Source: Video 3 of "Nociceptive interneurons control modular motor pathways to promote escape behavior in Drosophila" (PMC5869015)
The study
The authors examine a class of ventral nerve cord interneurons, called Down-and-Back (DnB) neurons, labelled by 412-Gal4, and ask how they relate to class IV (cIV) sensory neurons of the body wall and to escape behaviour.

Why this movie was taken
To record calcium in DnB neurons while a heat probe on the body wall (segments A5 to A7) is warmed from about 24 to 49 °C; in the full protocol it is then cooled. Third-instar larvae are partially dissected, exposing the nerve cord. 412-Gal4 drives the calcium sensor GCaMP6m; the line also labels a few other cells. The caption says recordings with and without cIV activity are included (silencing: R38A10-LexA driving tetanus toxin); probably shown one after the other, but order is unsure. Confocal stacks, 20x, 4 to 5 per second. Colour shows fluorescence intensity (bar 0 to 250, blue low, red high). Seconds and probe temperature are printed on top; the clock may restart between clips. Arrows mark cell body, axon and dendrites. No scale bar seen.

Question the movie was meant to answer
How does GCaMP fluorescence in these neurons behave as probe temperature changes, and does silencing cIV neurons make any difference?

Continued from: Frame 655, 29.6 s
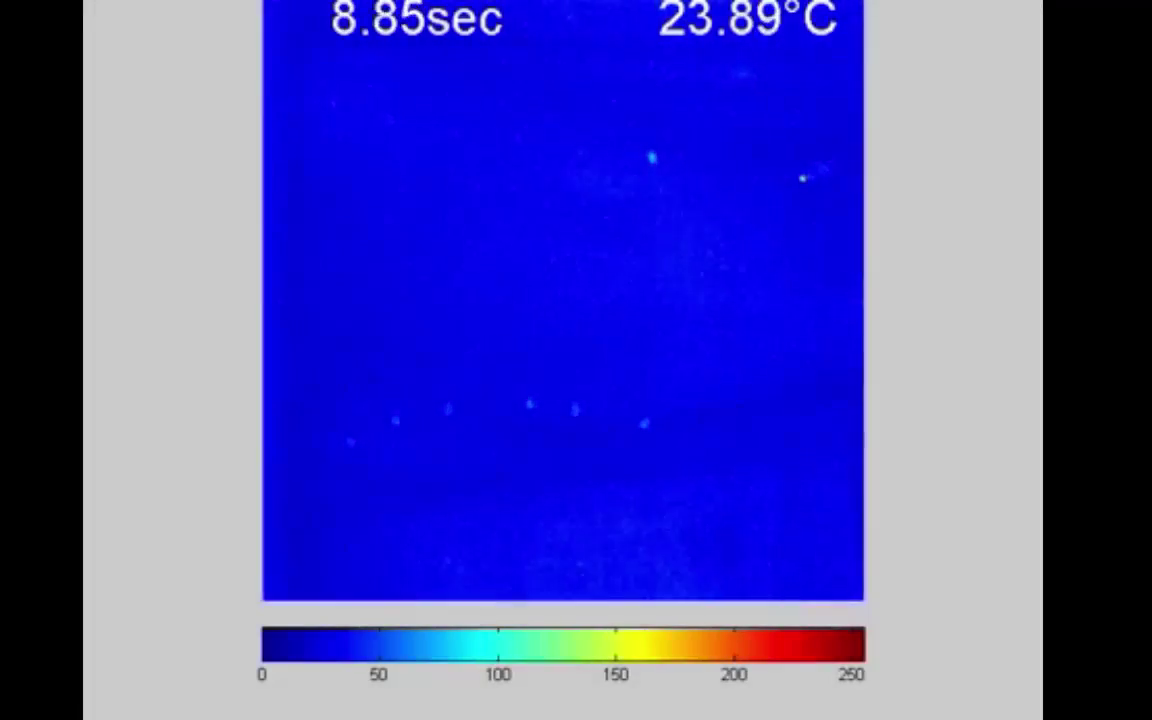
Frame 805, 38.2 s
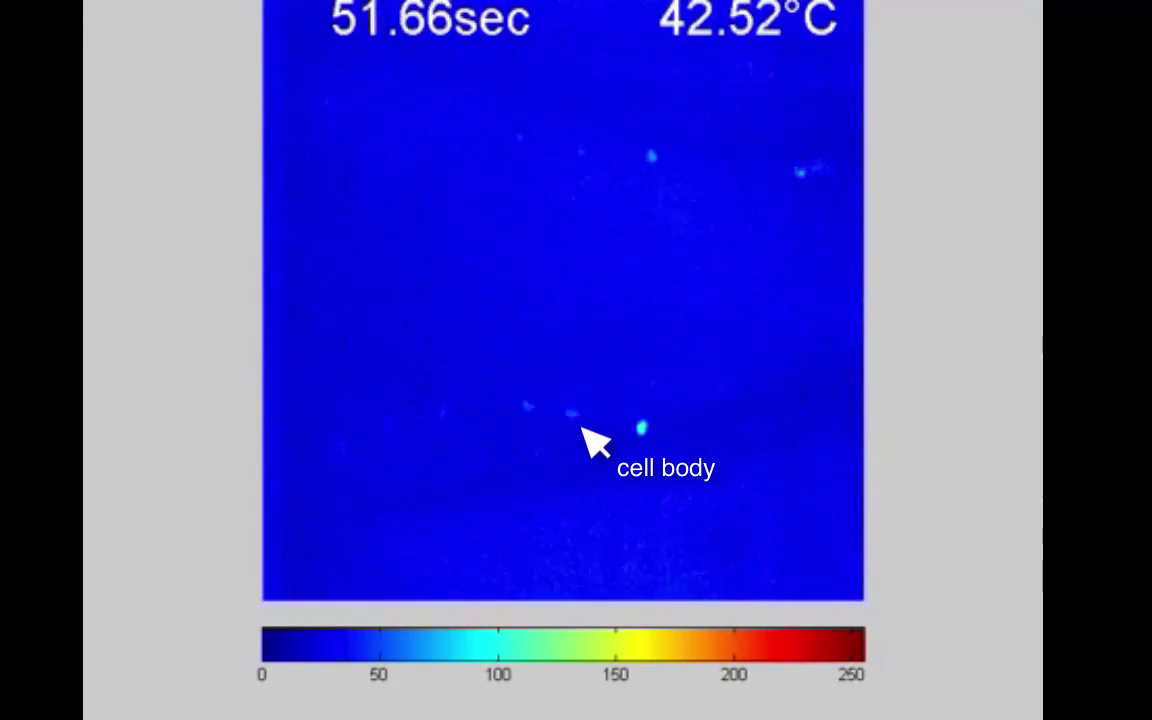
Several DnB cells in this second larva respond together as heat nears the noxious range. None brightens while the probe warms from 23.9 to about 36 °C; the row fades there to about 35 to 45 as cells slip out of focus. The cell beside the arrowed soma begins to climb near 37 °C. Then, within 0.9 s at 38.4 °C, it jumps from about 73 to 105 or more, the arrowed soma doubles from about 40 to 80, the next cell brightens slightly, and neurite pieces appear beside the arrowed soma and its neighbour at about 60. One opposite cell does not change in that step, so calcium entry explains it better than a focus change alone, although the other opposite cell wavers.

The response does not last: the neurites are almost gone by 40.5 °C, the neighbour is back near 60 at 41.1 °C and the soma near 45 at 42.3 °C. The neighbour then climbs again to about 110 at 42.5 °C. The onset matches the first larva's, as a shared nociceptive threshold would, probably cIV transmitter release beginning to drive DnB cells.

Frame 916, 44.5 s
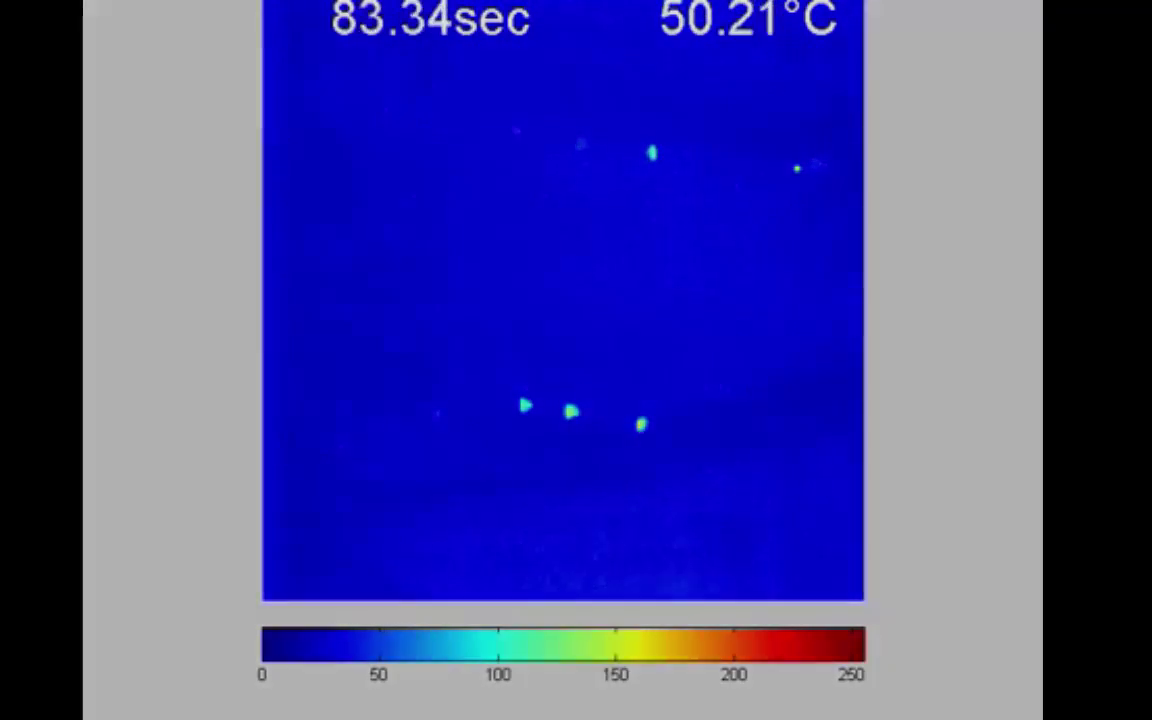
The DnB response in this second larva spreads to more cells and, unlike the first larva's, persists to the peak of heating. The arrowed soma rises in swings from about 50 at 42.5 °C to roughly 145 near 47.5 to 48 °C and still reads about 130 at 50.2 °C. The neighbour peaks near 190 at 49.6 °C and eases to about 145, while the next cell climbs from about 50 to 110. Against their resting 45 to 55 these are two- to fourfold rises, probably because strengthening cIV input recruits more cells. Neurites show only as faint, brief specks near 45 °C and above.

The neighbour's level waxes and wanes about every 13 s, and a cell across the cord swings with the arrowed soma, both opposite cells rising well above rest at times. A slow focus movement could do this; so could a motor rhythm in the cord, since spontaneous waves repeat about every 6 to 8 s in isolated cords (PMC4637366). Neither easily explains the sustained gain in three neighbours. Persistence near 50 °C argues against collapse as an inevitable effect of heat. Dependence on cIV release still needs the toxin preparation.

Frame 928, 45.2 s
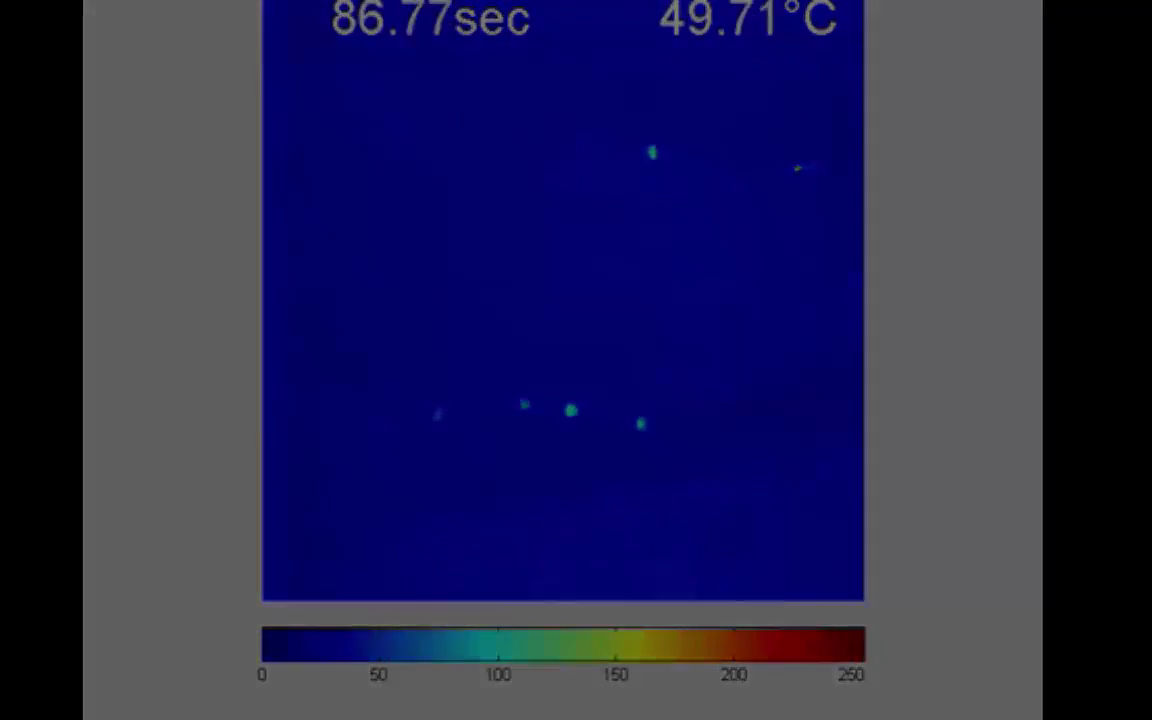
The responding DnB row loses signal as the probe turns from heating to cooling, although at 49.71 °C it is still well within the noxious range. Judged against the equally dimmed scale bar, the three neighbouring cells ease from roughly 110 to 145 down to about 70 to 105 over 3.4 s of printed clock. They still sit above the row's resting 45 to 55, so this is a partial decline, not the near-complete loss the first larva showed before cooling. The neighbour had already begun falling before the temperature peaked, so cooling did not start its decline.

A half-degree drop seems too small to switch off cIV neurons, so adaptation or synaptic depression may be lowering the drive, or this may be the falling phase of another swing like those seen during heating. Small focus shifts also remain possible, since a faint cell further along the row becomes clearer. The brighter opposite cell holds near 110. No rebound or neurite signal appears, and the fade-out prevents us from seeing recovery or further decay.

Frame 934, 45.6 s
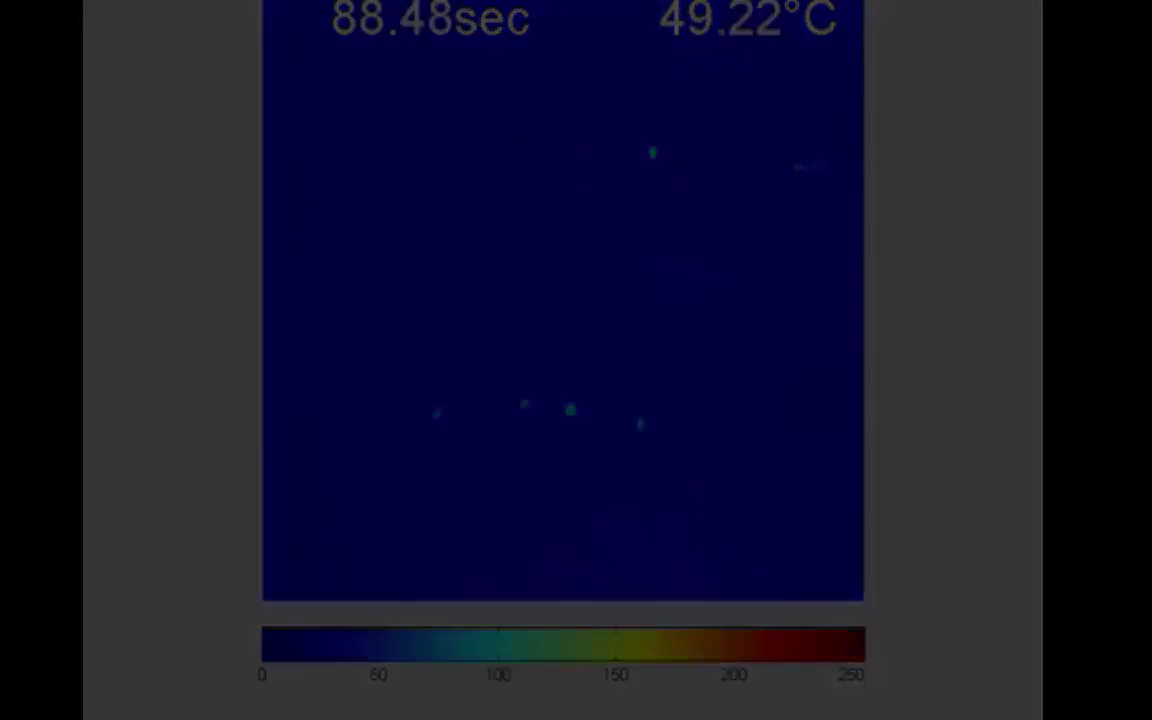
The responding DnB cells keep losing signal in the first moments of cooling: the probe falls only from 49.71 to 49.22 °C over 1.7 s of printed clock, so cIV neurons remain under strongly noxious heat. Judged against the equally dimmed scale bar, the three cells slip together from roughly 70 to 105 down to about 65 to 80, still above their resting 45 to 55, while the faint fourth cell becomes slightly clearer. The brighter opposite cell stays near 90 to 110.

A decline shared by three neighbours fits falling cIV drive, adaptation or synaptic depression, but the fourth cell's opposite change suggests that a small focus shift contributes. GCaMP6m signals usually fall substantially within a second or two once calcium entry stops, so a slower, partial fall probably means that some entry continues. The fade-out makes these readings less reliable. The recording shows no recovery at harmless temperature, and dependence on cIV release remains untested.

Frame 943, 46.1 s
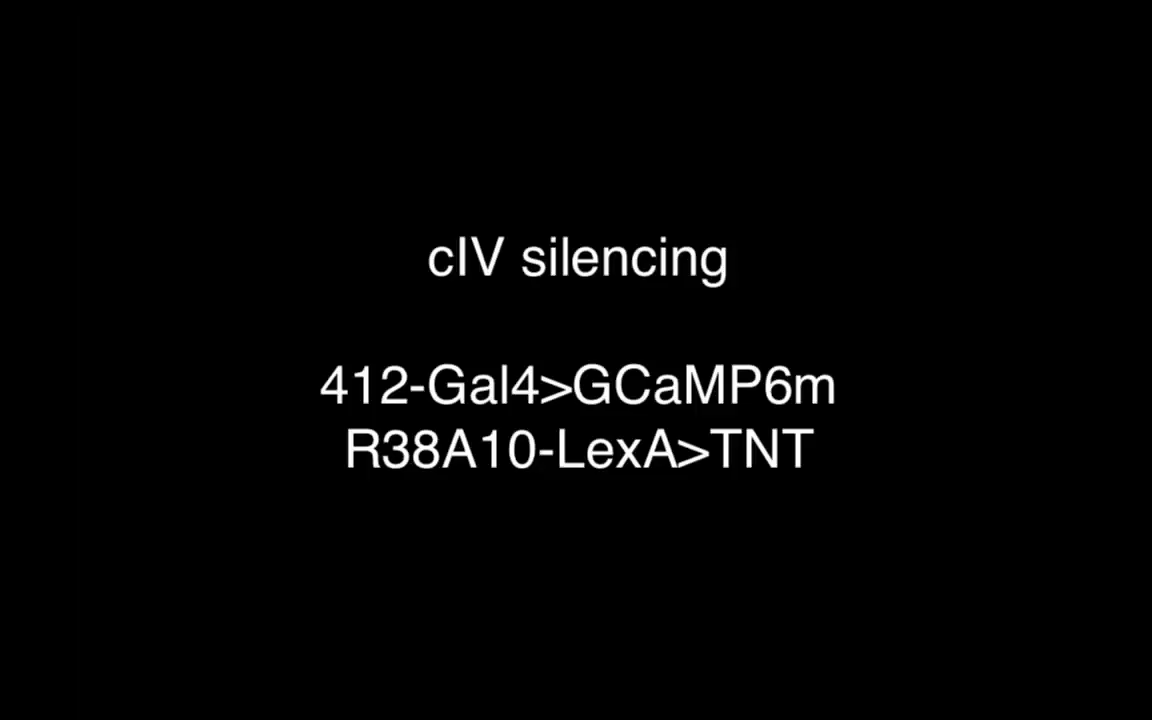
The second larva's DnB cells show no rebound as the probe cools from 49.22 to 48.71 °C. The same row cells and the brighter opposite cell stay in place until the fade-out hides them, so recovery at a harmless temperature is again unseen.

The card now announces cIV silencing, with tetanus toxin driven by R38A10-LexA in addition to 412-Gal4>GCaMP6m. This supports my reading that the second larva was the toxin-free control, so its two- to fourfold calcium rise probably occurred with working cIV synapses.

In the next larva, cIV neurons should still sense heat and fire, but cleaved synaptobrevin should block most of their transmitter release. If that release drives DnB cells, their calcium should stay near rest above about 38 °C. A remaining rise would point to other heat-sensitive inputs, direct warming of the cord or incomplete silencing. Because this is one control animal and its cells wavered in focus, one flat toxin recording would be suggestive rather than decisive.

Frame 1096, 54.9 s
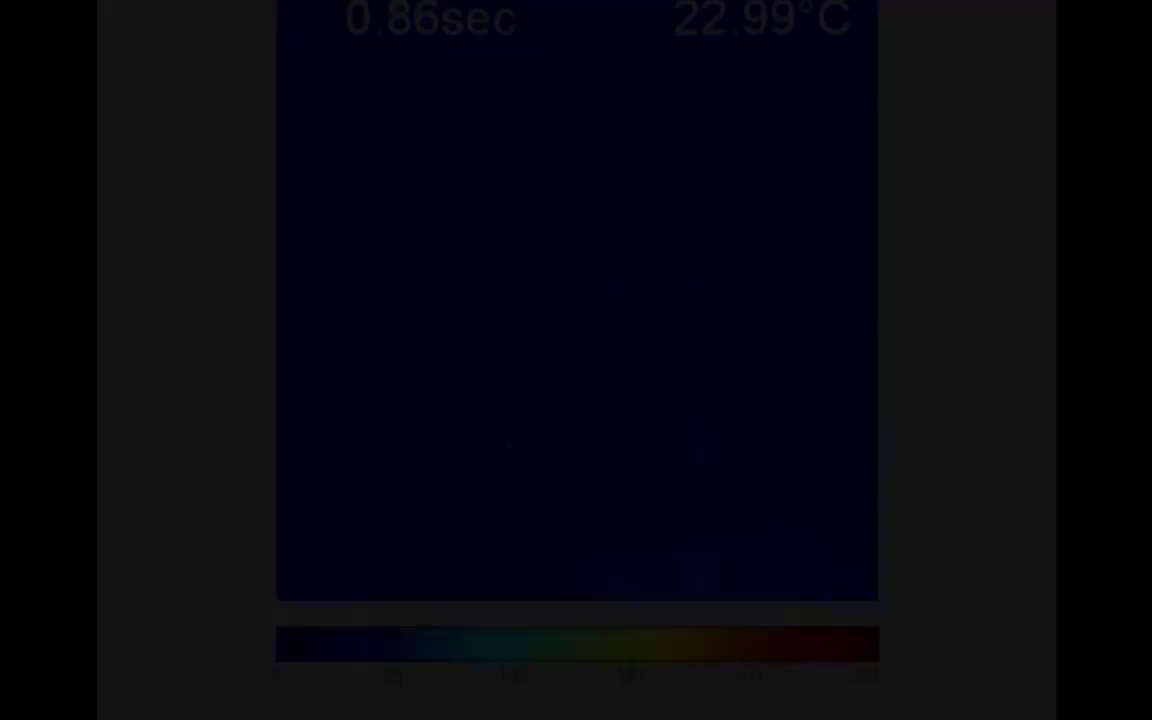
The third larva, whose card announces tetanus toxin in its cIV neurons, begins with its labelled neurons at rest. The clock has restarted at 0.86 s and the probe is at 22.99 °C, about a degree cooler than at the start of the earlier clips but equally harmless. Its cIV neurons therefore have no noxious heat to encode, and the toxin has no heat-evoked release to block.

A few faint GCaMP-positive specks, a diffuse haze and a weak patch at the field's edge are all that emerge from the background. None can be assigned to DnB without arrows. The fade-in is at its darkest, so this frame cannot show whether losing cIV transmitter release lowers resting calcium, as it might if cIV neurons supplied tonic drive. The specks do suggest that some sensor-bearing cells are in focus, which matters because a flat trace above 40 °C would mean little if the DnB cells were out of view.

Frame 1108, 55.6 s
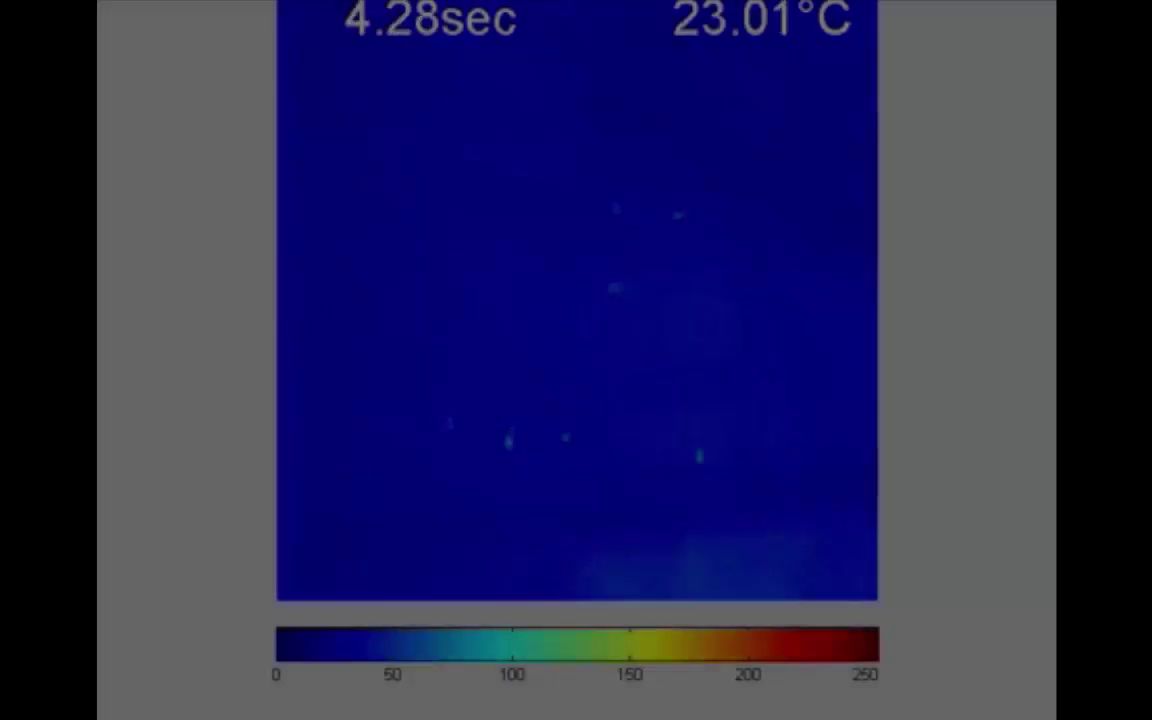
The labelled neurons in this third larva rest quietly, with the probe held between 22.99 and 23.01 °C over 3.4 s of printed clock, so the toxin-expressing cIV neurons still have no heat signal to transmit. About seven GCaMP-positive spots now stand out in two groups, four in one and three in the other, because the fade-in is lifting. Against the equally dimmed scale bar, the two clearest read roughly 65 and the rest about 40 to 50. No spot flares and no axon or dendrite emerges.

These levels resemble the control row at rest, so blocking cIV release has no obvious effect on baseline calcium, as expected if cIV neurons supply little drive at harmless temperatures. Sensor level and focus differ between animals, so a small effect could be missed. Several cells are in view, which eases my concern about a flat trace, although none can yet be assigned to DnB.

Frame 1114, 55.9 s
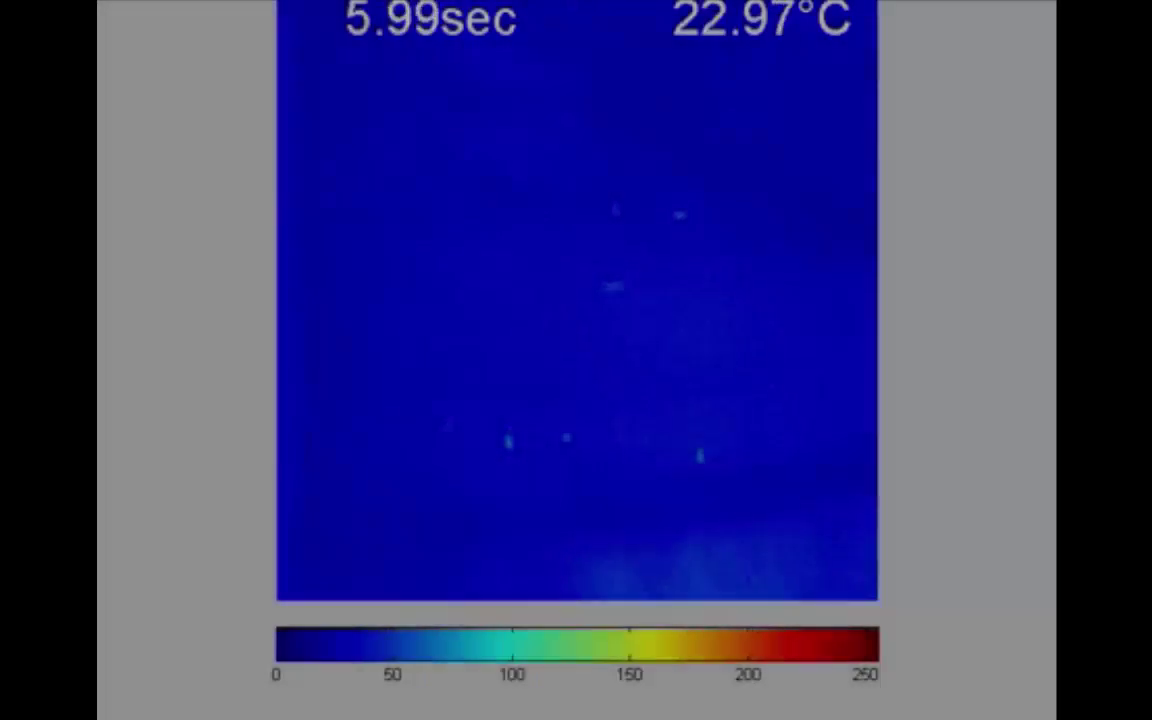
The labelled neurons in the toxin-expressing larva stay at rest: the probe holds between 22.97 and 23.02 °C over 1.7 s of printed clock, so cIV neurons still encode no heat. Judged against the scale bar, which lightens with the fade-in, the three clearest cells of one group keep roughly 50 to 65 and the opposite group about 40 to 50. No cell flares and no axon or dendrite emerges.

The faintest of the seven spots almost sinks into the background although the display is lightening. It was barely above background to begin with, so a slight focus shift is more likely than a fall in calcium. The other six hold their positions, which leaves a steady baseline against which any rise above 40 °C could be read. Whether loss of cIV transmitter release blocks that rise remains untested until warming.

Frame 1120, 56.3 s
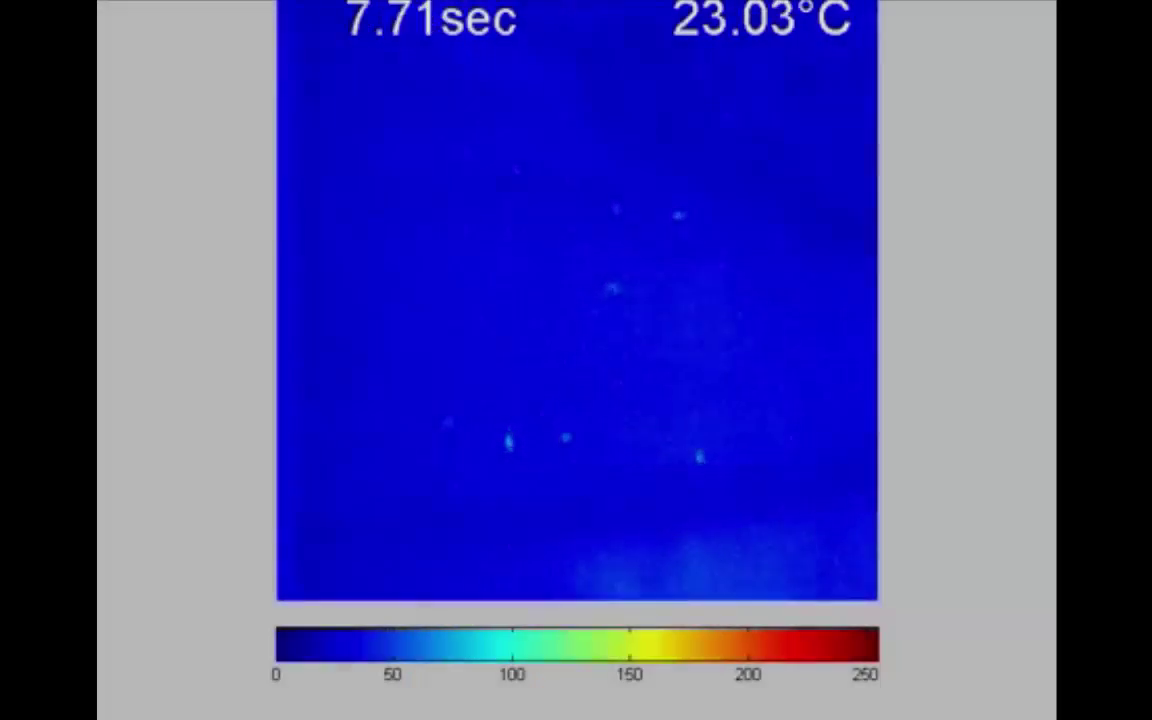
The toxin-expressing larva's labelled neurons remain at unheated baseline: the probe stays between 22.97 and 23.03 °C over 1.7 s of printed clock, so the cIV neurons have no noxious heat to encode. Judged against the scale bar, which lightens with the fade-in, the three clearest cells of one group keep roughly 55 to 70 and the opposite group about 40 to 55. No axon or dendrite emerges.

The faintest of the seven spots returns and then weakens slightly while its neighbours hold steady. This supports focus or detection noise over a real calcium change. An eighth, barely visible speck near the opposite group is probably another dim cell or neurite revealed by the lighter display. The cells hold their positions, and none shows a strong spontaneous burst that could be mistaken for a heat response. Whether blocking cIV release prevents the rise above 40 °C is still untested.

